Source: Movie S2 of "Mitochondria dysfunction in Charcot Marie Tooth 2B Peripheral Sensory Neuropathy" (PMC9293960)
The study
CMT2B is caused by missense mutations in the GTPase Rab7. The authors use patient fibroblasts and a knockin mouse carrying Rab7 V162M to ask how the mutation, expressed at physiological level, bears on the shape, transport and membrane potential of mitochondria, in peripheral sensory and in central neurons.

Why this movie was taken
It is the heterozygous (fl/+) member of a set of three; the companion movies show wild type (+/+) and homozygous (fl/fl). Dorsal root ganglion (DRG) sensory neurons from E18 mouse embryos were cultured on poly-L-lysine and imaged live at 4-7 days in vitro. Red is Mito Tracker Red FM, which labels mitochondria. Single panel showing mitochondria in an axon, 63X objective. According to the methods, one frame was taken every 2 s for 2 min (60 frames here). No clock, scale bar or label is visible, and which end of the axon leads to the cell body is not stated.

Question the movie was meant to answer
Do mitochondria in the axon of a heterozygous neuron move, and if so how many, in which directions and how fast?

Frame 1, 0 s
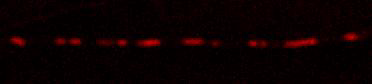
This axon of a sensory neuron holds its mitochondria in single file, about a dozen MitoTracker-labelled bodies separated by gaps. They range from short, round ones to a few rods several times longer, and two close pairs could be neighbours or one organelle pinched in the middle, which this resolution cannot settle. The dye enters mitochondria largely because of their membrane potential, so the labelled ones were probably polarized when loaded; the fainter ones may be thinner, out of focus or less polarized.

DRG axons are extremely long in the animal, so mitochondria must be delivered far from the cell body to supply ATP and buffer calcium. From other work, kinesin-1 carries them outward and dynein back along microtubules, through Miro and TRAK adaptors, while anchors such as syntaphilin hold many in place. Movement is typically stop-and-go, at tenths of a micrometre to about 1 µm per second.

Rab7 acts mainly on late endosomes and lysosomes, but also at their contacts with mitochondria, where its GTP hydrolysis influences fission. Here one allele carries V162M, which alters nucleotide exchange, beside one normal copy. The test is whether that disturbs transport. One frame cannot separate moving from docked mitochondria, and without a marked cell body, direction cannot be called anterograde or retrograde.

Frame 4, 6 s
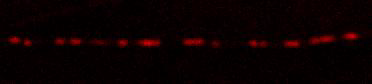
Motor-driven transport is working in this heterozygous axon, but on few mitochondria: two small signals advance toward the right-hand end while most hold their places, as docked organelles would. At the left end of the row, one short body lengthens and resolves into two by 6 s, its leading piece moving ahead and the other staying nearly put. This could be fission, or two touching mitochondria parting; no constriction is resolved.

The longest rod noted at 0 s was probably several mitochondria in contact. By 2 s it has become a stationary piece and a compact, very bright body, which barely advances to 4 s and then extends forward as a longer, dimmer pair. Its total dye hardly changes while it shortens and lengthens again, so the brightening reflects dye packed into less length and need not mean higher membrane potential. Both its ends have moved on by 6 s, so the whole body travels: probably two mitochondria that overlapped and are moving together, though one organelle contracting and stretching, or dividing, is possible. Matching directions suggest the same motor type, but which one is unknown. A faint mitochondrion edges the opposite way by up to about half its length.

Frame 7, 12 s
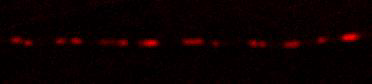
The run at the right-hand end of the axon continues, but the pair splits up: at 10 s one mitochondrion moves on while a small one stays behind, and by 12 s the traveller's signal merges with the last labelled mitochondrion into one brighter body. The small one now rests where no mitochondrion lay at 0-4 s, so it was carried there rather than having been parked all along. Their dye adds up to that of the earlier bright body, so two mitochondria probably travelled overlapped and one was set down; fission of a single organelle would give the same result. The traveller covers somewhat more than its own length in about 4 s. If it is 1-2 µm long, that is a few tenths of a micrometre per second, in the range of motor transport. The brightening at the last mitochondrion again fits overlapping dye. Fusion is possible, and separation later would argue against it.

Farther left, a faint, elongated mitochondrion stays in its shifted place to 8 s, then swings back rightward to touch its neighbour, so its leftward drift is not sustained. The leading piece of the leftmost pair has stopped, consistent with stop-and-go transport. Most others stay in place. Visible movement is thus sparse and mainly rightward so far, too short a sample to judge the effect of the mutant allele.

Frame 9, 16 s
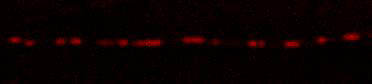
The mobile mitochondrion at the right-hand end of the axon passes the parked one. Their merged body lengthens forward at 14 s. By 16 s a shorter, dimmer mitochondrion remains almost where it was, with only a faint trace ahead at the limit of view. This argues against the fusion considered at 12 s: two organelles probably overlapped, and a motor then carried one onward while the other stayed docked. Their dimming needs no loss of membrane potential.

Left of the middle, the brightest compact body behaves similarly but spreads both ways. It barely changes to 14 s, then by 16 s reaches farther left and slightly right, with its peak dimming. Overlapping mitochondria sliding apart would explain this, and the leftward part could be the first opposite-directed movement; a single organelle stretching is also possible. The leftmost pair separates slightly after a small wobble, too little to count as a run. The rest hold their places.

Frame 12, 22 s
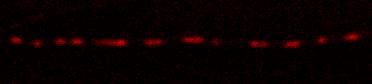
Transport in this axon is now clearly bidirectional. The leftward part of the elongated body left of the middle detaches by 18 s and reaches the next mitochondrion. By 20 s the two merge into one compact, very bright spot, and by 22 s that spot dims while the faint stretch beyond it brightens. A mitochondrion probably ran leftward over a docked one, adding its dye signal briefly, and is now overlapping the fainter neighbour. This supports sliding apart over the simple stretching considered at 16 s, though fission before departure is still possible. It moves roughly half its length or more per 2 s, so a few tenths of a micrometre per second if it is 1-2 µm long.

The leading piece of the leftmost pair makes a short rightward run by 18 s, then parks again: stop-and-go transport. Opposite runs suggest that both kinesin and dynein are active despite the mutant allele, although their rates cannot yet be compared. Most other mitochondria stay docked.

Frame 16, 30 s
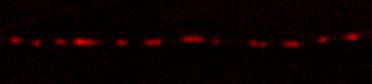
The leftward traveller clears the docked mitochondrion it was crossing and continues in stop-and-go fashion. By 24 s the elongated signal has parted: a short, dimmer body stays where the bright spot had been, and another lies to its left. The parked organelle keeps its place through 30 s, supporting a passing event, so its earlier brightness was probably summed dye. The traveller barely advances from 24 to 26 s, then restarts, moving about a third of its length by 28 s and more by 30 s, when its signal merges with the next mitochondrion. This is probably another overlap; fusion cannot be excluded.

The faint mitochondrion on this stretch is harder to follow. A weak bridge ahead of the traveller at 24 s is gone by 26 s, and a weak tail trails it at 30 s, so which signal belongs to which organelle is uncertain.

The other mitochondria only jitter, as expected if docked. One leftward run cannot show whether the mutant allele alters speed, but pausing and restarting still work here.

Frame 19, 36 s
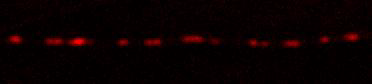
Motors are driving mitochondria in opposite directions toward the same short stretch of axon. The leading piece of the old leftmost pair, parked since about 18 s, restarts and moves roughly its own length rightward by 32 s, or about 0.5 µm/s if it is 1 µm long. It then slows and meets the next mitochondrion, and by 36 s the two signals form one continuous rod. Contact is enough to explain this; fusion would need them to stay joined.

Meanwhile the leftward traveller runs onto the bright mitochondrion it reached at 30 s. Their elongated signal shortens into a compact, intense body by 34 s, which again fits summed dye rather than a rise in membrane potential. A weak leftward extension at 36 s may be the traveller starting to emerge. The faint mitochondrion behind creeps the same way, more slowly.

At the left end, a faint signal at 34 s is gone by 36 s as the end mitochondrion brightens, possibly a newcomer overlapping it. The rest remain docked.

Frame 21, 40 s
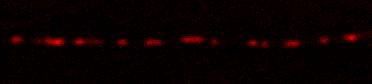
The leftward traveller drops off its parked neighbour and runs onto the next mitochondria. Its signal bridges the gap at 38 s. By 40 s the gap is open again, the mitochondrion it was crossing is shorter and dimmer in its old place, and the rod to the left has become the bright one. Dye signal passing from one docked organelle to the next fits passing rather than fusion. The traveller covers over one body length in 4 s, or roughly 0.4-0.8 µm/s if it is 1-2 µm long, faster than its earlier creep.

At the left end, a faint body appears just right of the end mitochondrion at 38 s, and a similar one touches the rod at 40 s. This is probably the newcomer suspected at 36 s, moving rightward, although the last signal could instead be something leaving the rod leftward.

The faint mitochondrion behind the traveller now reaches farther right, so its leftward creep was not sustained; it may have reversed or stretched. The others stay docked.

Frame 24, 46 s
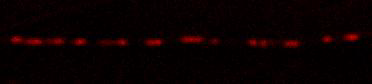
The leftward traveller has crossed another docked mitochondrion, so leftward transport persists through repeated encounters. The rod at the left shortens into an intense body at 42 s, extends leftward at 44 s, and by 46 s has parted into a body nearly touching the end mitochondrion and a dimmer one in the rod's old place. This again fits dye overlap and passing. The traveller moves about one body length in 4 s, a few tenths of a micrometre per second if 1-2 µm long.

The faint signal left of the rod at 40 s is gone by 42 s, before anything emerges leftward, and the rod gains dye, favouring a newcomer that moved rightward into it. The body emerging leftward carries more dye than the traveller brought in, so a second small mitochondrion is probably leaving with it.

The faint mitochondrion behind the traveller now moves right as a whole, freeing its trailing end and touching its neighbour by 46 s. This supports a reversal over stretching, if it is the same organelle.

Near the right-hand end, a very faint body appears left of a small docked mitochondrion at 44 s and already beyond the next docked rod at 46 s. It is probably a dim mitochondrion, or another dye-labelled organelle, running leftward much faster than the rest: over four short-mitochondrion lengths in 2 s, about 2 µm/s if those are 1 µm long. The small mitochondrion itself shifts slightly right; most others stay docked.

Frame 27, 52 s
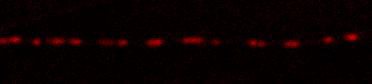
The leftward traveller crosses the end mitochondrion and reaches the edge of view, so one organelle has probably passed a series of docked neighbours without visibly displacing most of them. Their signals merge into a compact, intense body at 48 s, and by 50 s a second body extends leftward while the end mitochondrion keeps its place and dims: summed dye again, rather than fusion or a rise in membrane potential. The traveller covers about two body lengths in 4 s, roughly 0.5-1 µm/s if it is 1-2 µm long, then barely shifts by 52 s, probably pausing.

A small mitochondrion is uncovered behind it, steps rightward by 50 s and stops. It probably left the rod overlapped with the traveller and then fell behind. It may be the newcomer that entered the rod by 42 s, or the piece that had parked there since 36 s; a fragment left by fission is also possible.

The very faint, fast body seen at 44-46 s probably keeps going: a weak streak lies right of the small mitochondrion next to the long midpoint body at 48 s, and another has reached that body's far side by 50 s, on the same line and at the same speed. Beyond that it is too dim to follow.

By 52 s, the mitochondrion right of the rod shifts leftward by nearly half its length, possibly undocking. The faint one farther right stretches left again, so its rightward run was not sustained. The others only jitter.

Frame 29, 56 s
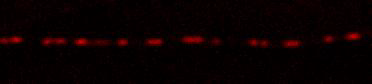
Both directions of transport remain active at the left end of this heterozygous axon. The long-distance leftward traveller, paused at 52 s, has gone from view by 54 s, so it probably restarted and left. A mitochondrion at the same edge at 56 s could be the traveller returning or another one entering; identity is lost out of view.

The small mitochondrion uncovered at 50 s restarts rightward, covering about its own length in 4 s (roughly 0.25 µm/s if 1 µm long), and touches the rod by 56 s. Its stop and restart in one direction fit motor-driven transport.

The mitochondrion right of the rod returns rightward by 54 s, so the undocking suggested at 52 s was not sustained. The faint one edges right, then shifts left by about half its length, leaving one neighbour for the other. Its repeated reversals suggest opposing motors or a loose tether, without lasting net transport. Most others stay docked.

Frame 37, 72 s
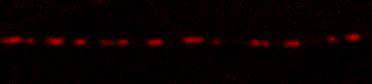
Transport is still concentrated at the left end of this axon, where mitochondria reverse over longer distances and new ones enter from beyond the view. The small mitochondrion that had touched the rod separates leftward by 62 s, so its rightward run was not sustained. It appears as a faint, elongated signal across the gap at 64 s. By 66 s the gap is empty and the end mitochondrion is brighter, as summed dye would make it. It covers about a body length per 2 s, roughly 0.5 µm/s or more if 1 µm long.

Meanwhile the body at the edge of view has gone by 60 s, and a bright mitochondrion appears there by 64 s and adjoins the end one to 70 s. The dye at this end of the axon rises by about half between 62 and 70 s, so at least one mitochondrion, perhaps two, has moved in.

Transport then turns rightward: the end signal stretches right at 68 s, dye bridges the gap by 70 s, and by 72 s the rod is compact and brighter, with a small body left between. One mitochondrion has probably run from the end mitochondrion to the rod, about two to three body lengths in 4 s, while another lags. The same traveller may have switched motors, or a newcomer may have crossed; overlap hides which.

The faint mitochondrion returns to its right-hand neighbour by 58 s and stays, suggesting temporary docking. Near the right end, a small one creeps rightward by about a third of its length; most others stay docked.

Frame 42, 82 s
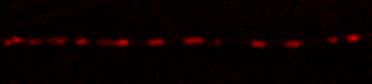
A mitochondrion makes the longest sustained rightward run so far. It leaves the bright rod at 74 s, overlaps the next mitochondrion by 76 s, trails out of its far side at 78 s, reaches the faint one at 80 s and brightens that one's right-hand neighbour by 82 s. Each docked organelle brightens and then dims in its old place, which again fits summed dye and passing rather than fusion. The traveller covers about four body lengths in 10 s, roughly 0.4-0.8 µm/s if it is 1-2 µm long, similar to the earlier leftward traveller. It needs no pause at the rod, so this is probably the same run that set out from the end mitochondrion at 68 s.

The small body thought to be lagging at 72 s was not following: it goes left and merges with the end mitochondrion by 74 s, as does the newcomer at the edge of view. Their signals form one bright body that resolves by 82 s into two adjoining ones, with a third, faint body emerging rightward at 80-82 s. This could be the small one reversing or the newcomer passing through.

Right of the middle, two close bodies draw into one more compact signal by 76-80 s, through overlap or possibly fusion. Most others stay docked.

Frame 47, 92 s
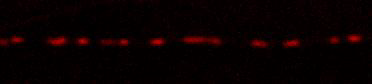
The long rightward run continues, carrying one mitochondrion from left of the middle to beyond the longest docked body near the axon's midpoint. It leaves the faint one's right-hand neighbour, which dims in place by 84 s, overlaps the next mitochondrion by 86 s, bridges the gap at 88 s and joins the long body by 90 s. By 92 s, signal extends from that body's far side onto the small mitochondrion ahead. The traveller covers five to six body lengths in 10 s, roughly 0.5-1.2 µm/s if it is 1-2 µm long. Thus fast, persistent transport is possible despite the mutant allele, though one run cannot establish the average rate.

At the left, the small follower steps right by 84 s, pauses against the rod, then merges into a compact, brighter signal by 92 s. A body separates leftward from the end mitochondrion at 92 s. The faint mitochondrion shifts left by 84 s and returns by 88 s, so its docking was not sustained. Most others stay put.

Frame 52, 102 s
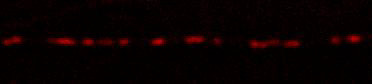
The long-distance rightward traveller keeps going but in stop-and-go fashion. It clears the small mitochondrion beside the long docked body as a faint, elongated signal at 94 s, and reaches the next docked organelle by 96 s, advancing about a body length per 2 s (0.5-1 µm/s if 1-2 µm long). It then lingers there, their summed dye forming a compact bright body at 98 s, before emerging on the far side at 100 s and touching the following mitochondrion at 102 s. The small mitochondrion it crossed dims in place, again favouring passing over fusion. The pause may reflect a crowded track or brief motor disengagement; the movie cannot tell which.

At the left, the compact rod stays bright until 100 s, then lengthens and dims, so overlapping organelles are probably sliding apart. Its right-hand neighbour creeps rightward by almost half its length, slower than the traveller. The body that separated at 92 s returns to the end mitochondrion, and the faint one again shifts left, then back. Most others stay docked.

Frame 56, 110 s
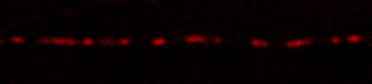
Motors carry mitochondria rightward at two places along this axon. The long-distance traveller overlaps the next docked mitochondrion by 104 s, forms a compact, bright signal at 106 s and reaches out of its far side by 108 s. It then makes no clear advance to 110 s, still partly overlapping. It moves about two body lengths in 6 s (roughly 0.3-0.7 µm/s if it is 1-2 µm long), then pauses, as it did at the previous docked organelle.

At the left end, the outer of two adjoining mitochondria probably starts another run. It merges with the end mitochondrion at 106 s, extends beyond it at 108 s and reaches the rod by 110 s, leaving the end mitochondrion dimmer in place: passing again, at about a body length per 2 s (0.5-1 µm/s if 1-2 µm long). Part of the rod drawing leftward at 110 s is less likely but possible. Another mitochondrion appears at the edge by 108 s.

The faint mitochondrion again moves right, then slightly back. The rod's right-hand neighbour has stopped creeping, and the others stay docked.

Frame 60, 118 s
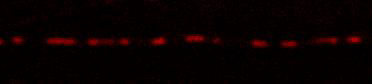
Motors complete another step of the long rightward run as the movie ends, after a pause. The traveller still overlaps its docked neighbour at 112-114 s, begins to part by 116 s and, by 118 s, is a faint, elongated body touching the small mitochondrion ahead. That last step is about one body length in 2 s (0.5-1 µm/s if 1-2 µm long). The docked organelle stays behind, again favouring passing.

At the left, the newcomer slows sharply on meeting the rod: its trailing end draws in over 8 s while the rod's far end holds, making a leftward-drawn rod less likely. The rod's right-hand neighbour restarts, overlaps the faint mitochondrion at 114 s, shifts right, then slips partly back. The faint one also swings left, right and slightly left; contact or a tether might link them.

Overall, a few mitochondria in this heterozygous axon move both ways with pauses, while most stay docked. Whether V162M changes their number or speed needs the companion genotypes.

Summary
Motors move a few mitochondria along this sensory axon in both directions, while most of the dozen or so labelled ones stay docked. From other work, kinesin-1 and dynein drive such runs and anchors such as syntaphilin hold mitochondria in place (PMC10011603); none is labelled here.

From 0 to 16 s, a bright body, probably two overlapping mitochondria, leaves the longest rod and runs rightward; a small one is left behind on the way and the other passes the last docked one. From about 16 to 54 s, another goes leftward in stop-and-go steps from left of the middle, crossing docked neighbours, and leaves view. At the left end, small mitochondria enter, start, stop and reverse, notably at 34-74 s. From about 68 to 118 s, one probably runs from the left-hand end mitochondrion almost to the right end, slowing at 96-98 s and nearly stopping at 106-114 s. A very faint body also runs leftward at 44-50 s, much faster than the rest.

At most encounters, the docked organelle brightens and then dims in place, and the dye of the two roughly adds up. This fits passing organelles rather than fusion or a change in membrane potential.

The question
The movie answers partly. Mitochondria do move: about three make clear long runs (two rightward, one leftward), a fourth, very faint body probably makes a fast leftward one, and a few others make short or reversing runs, among roughly a dozen visible. One small mitochondrion near the right end also creeps rightward by more than its own length over the whole movie. The count is uncertain because organelles overlap and cross the edge of view.

The best evidence is 2-14 s and 68-118 s for rightward runs, and 16-50 s for the leftward run. If the travellers are 1-2 µm long, their averages including pauses are about 0.3-0.9 µm/s, and fast stretches such as 82-94 s reach about 0.6-1.4 µm/s; the faint body would move at about 2 µm/s or more. Without a scale bar these are estimates, near the 0.3-0.9 µm/s reported for retrograde mitochondria elsewhere (PMC10011603). Anterograde and retrograde cannot be assigned. The companion +/+ axon also shows only a few runs in both directions, and the fl/fl axon shows more moving and reversing mitochondria, but one axon of each cannot establish the effect of V162M.

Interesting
1. Travellers sometimes linger while overlapping docked mitochondria (30-36 and 106-114 s, more briefly 96-98 s), yet the same rightward one crosses several others without stopping (82-94 s). Docked organelles may obstruct the track or form brief contacts at some sites only. Confidence is low to moderate, because some pauses may be chance. Test: compare pausing at mitochondria and in gaps, in kymographs of many axons, with and without syntaphilin.

2. The faint mitochondrion left of the middle swings back and forth without lasting net transport (6-10, 38-58 and 82-118 s). Opposing motors or an elastic tether could do this. Confidence is moderate for the swings, low for the cause. Test: faster imaging with late endosomes and ER labelled, plus partial inhibition of kinesin or dynein.

3. Passing organelles usually separate, but two close bodies right of the middle draw together at about 76-80 s and mostly look single to 118 s, with no change in their total dye. Two peaks are weakly resolved again in a few frames (for example 90 and 108 s), so persistent overlap is likelier than fusion. Confidence in fusion is low. Test: photoactivate matrix GFP in one mitochondrion and look for content mixing, comparing genotypes.

